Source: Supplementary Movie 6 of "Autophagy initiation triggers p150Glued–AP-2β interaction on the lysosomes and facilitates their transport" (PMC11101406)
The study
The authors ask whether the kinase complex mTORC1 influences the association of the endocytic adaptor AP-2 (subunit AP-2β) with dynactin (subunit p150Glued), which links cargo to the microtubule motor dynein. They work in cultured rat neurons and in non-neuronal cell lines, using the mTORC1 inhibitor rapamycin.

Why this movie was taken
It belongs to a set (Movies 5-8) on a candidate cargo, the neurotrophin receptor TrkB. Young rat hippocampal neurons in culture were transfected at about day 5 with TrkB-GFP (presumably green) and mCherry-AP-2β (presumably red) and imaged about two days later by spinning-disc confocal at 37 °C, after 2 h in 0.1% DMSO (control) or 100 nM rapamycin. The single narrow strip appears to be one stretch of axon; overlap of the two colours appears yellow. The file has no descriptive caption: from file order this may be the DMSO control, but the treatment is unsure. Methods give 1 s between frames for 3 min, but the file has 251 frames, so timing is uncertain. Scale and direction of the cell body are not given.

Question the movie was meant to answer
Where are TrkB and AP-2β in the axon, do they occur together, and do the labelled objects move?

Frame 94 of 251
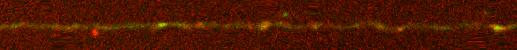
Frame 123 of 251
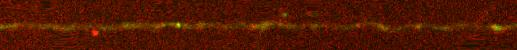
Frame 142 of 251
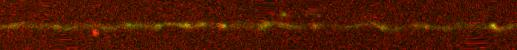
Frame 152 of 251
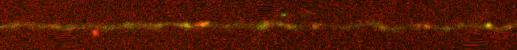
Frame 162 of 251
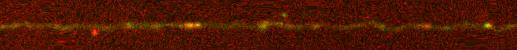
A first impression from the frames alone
AP-2β content of the end punctum rises and falls together with its somaward creep. Seen: the punctum holds both proteins early. It becomes TrkB-dominated and does not travel at about 93-129. It regains mixed AP-2β signal around 136, just as it starts creeping toward the soma. It turns TrkB-dominated again around 171-182, when the creep ends and AP-2β lies on its soma side. Known: AP-2 can associate with p150Glued, and dynein moves cargo toward the soma. Inference: AP-2β on the organelle may help engage dynein, so that loading starts the run and loss ends it. This is one object with one cycle, so coincidence, or a separate AP-2β carrier passing through, remains possible. The notes describe the steps but do not link them as a cycle.

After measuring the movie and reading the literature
Adaptor amount does not rise as creep starts
In one spot in one nerve fibre, the creep toward the cell body and the eye-visible colour shift are real, but the total adaptor protein on the spot does not measurably rise when the creep starts, and the dip at the stop affects both labels.

The claim: one TrkB/AP-2β punctum near the distal end of an axon regains AP-2β as it starts creeping toward the soma and loses it on stopping, as if AP-2β loading engaged dynein. The key tests, many organelles in raw data and AP-2β that cannot bind p150Glued, cannot be run here; this is one punctum and one run.

The motion is real: still at x=494-497, creeping left from about frame 134 to 172, then still at 481. Fig. S1H labels what appears to be this kymograph DMSO, soma to the left. MOESM5 is the same recording as a full field (r=0.88), so it is a second measurement, not a second cell.

The early turn to green is real, and is mainly TrkB gain (377 to 514; AP-2β 402 to 368). At onset the peak does become yellower, red/green 0.71 to 0.82 in MOESM6 and 0.59 to 0.66 in MOESM5, and peak red in MOESM5 rises about 12% (interval just above zero against one baseline, spanning zero against another). But total AP-2β does not rise: changes of -2.1 (-6.7 to 1.0) and +0.3 (-2.1 to 2.0). The signal becomes more compact rather than greater. One measure, with a two-sided flank, rises from 153 to 209 in MOESM6, but its flank contains a diffuse red patch. The method can detect AP-2β arriving: a neighbouring mover goes 0.52 to 0.74 and back when a red carrier meets it.

At the stop both colours dip (red 0.77, green 0.84 of running level), with a faint mixed patch ahead. Local focus, overlap or shedding could do this. Both recover without motion, and AP-2β was highest before any run, which speaks against a simple gate.

In the rapamycin axon, 1 of 5 run onsets has a red/green rise above 10%; 2 of 5 have a red rise above 10%. MOESM7 contains this axon, so the four movies hold two independent axons. A correlation with speed (r=0.44) exists only in a chosen window.

AP-2 is known to support retrograde TrkB transport on average (PMC5385568), and TrkB amphisome stops involve Snapin-dynein uncoupling (PMC6884526). The source paper counts objects and shows the kymograph but measures no content over time.

Conclusion: motion and hue change seen; an AP-2β loading cycle not found in this punctum, small changes below about 10% not excluded; mechanism untested. Low interest.

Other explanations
1) AP-2β loading starts the run and loss ends it. For: peak yellowing at onset, red dip at stop, 1-2 of 5 MOESM8 runs with a red rise. Against: no rise in total red here, red highest while not running, red recovery while stopped, 3 of 5 MOESM8 runs without a red rise over 10%. About 7%; not directly testable here.
2) A separate AP-2β carrier or patch overlaps or leaves. For: diffuse red distal to the punctum in about 75-150 and a mixed patch on the soma side in 171-200. Against: no resolved track joins or leaves. About 35% for the end dip, 15% for the whole pattern.
3) Local focus change at the bend of the axon. For: both channels dip together at a U-shaped bend. Against: whole axon and field do not dim. About 40% for the dip.
4) Noise, compression and resampling. For: channel behaviour at onset differs between the two renderings. Against: peak red/green rises in both. About 25% as a contributor.

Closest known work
Nearest: PMC5385568 (opened, passages): AP-2μ puncta travel in axons with retrograde preference and with LC3; AP-2 loss lowers TrkB velocity (0.39 to 0.25 μm/s). Same: AP-2 supports retrograde TrkB carriers. Differs: averages over carriers; I saw no per-organelle AP-2 level against start or stop. What is left as new after my checks: nothing established.
PMC6884526 (opened, passages): TrkB amphisomes stop at boutons when Snapin releases dynein; same kind of switch, different adaptor.
PMC11101406 (source, opened): rapamycin raises AP-2β/p150Glued objects, largely immobile, mobile fraction not significantly changed.
PMC10690479 (abstract only): HEATR5B links AP-1 membranes to dynein; analogous.

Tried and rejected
Ratio/velocity correlation with lags: no relation robust to window. Core red at onset with no, soma-side and distal flank, and peak: only peak (MOESM5) excludes zero, and only against 115-133. Global focus or bleaching: static punctum 265 drifts 0.90 to 0.78 at about frame 130; field stable. First automatic tracks lost or switched several objects, so their correlations (1 of 8 significant) were replaced by waypoint-guided tracks whose overlays I checked. Red-green offsets between static puncta are already ±1-2 px, so small registration changes are weak evidence. My first report said red was steady and only green narrowed; MOESM5 shows red narrows too, so I corrected this.

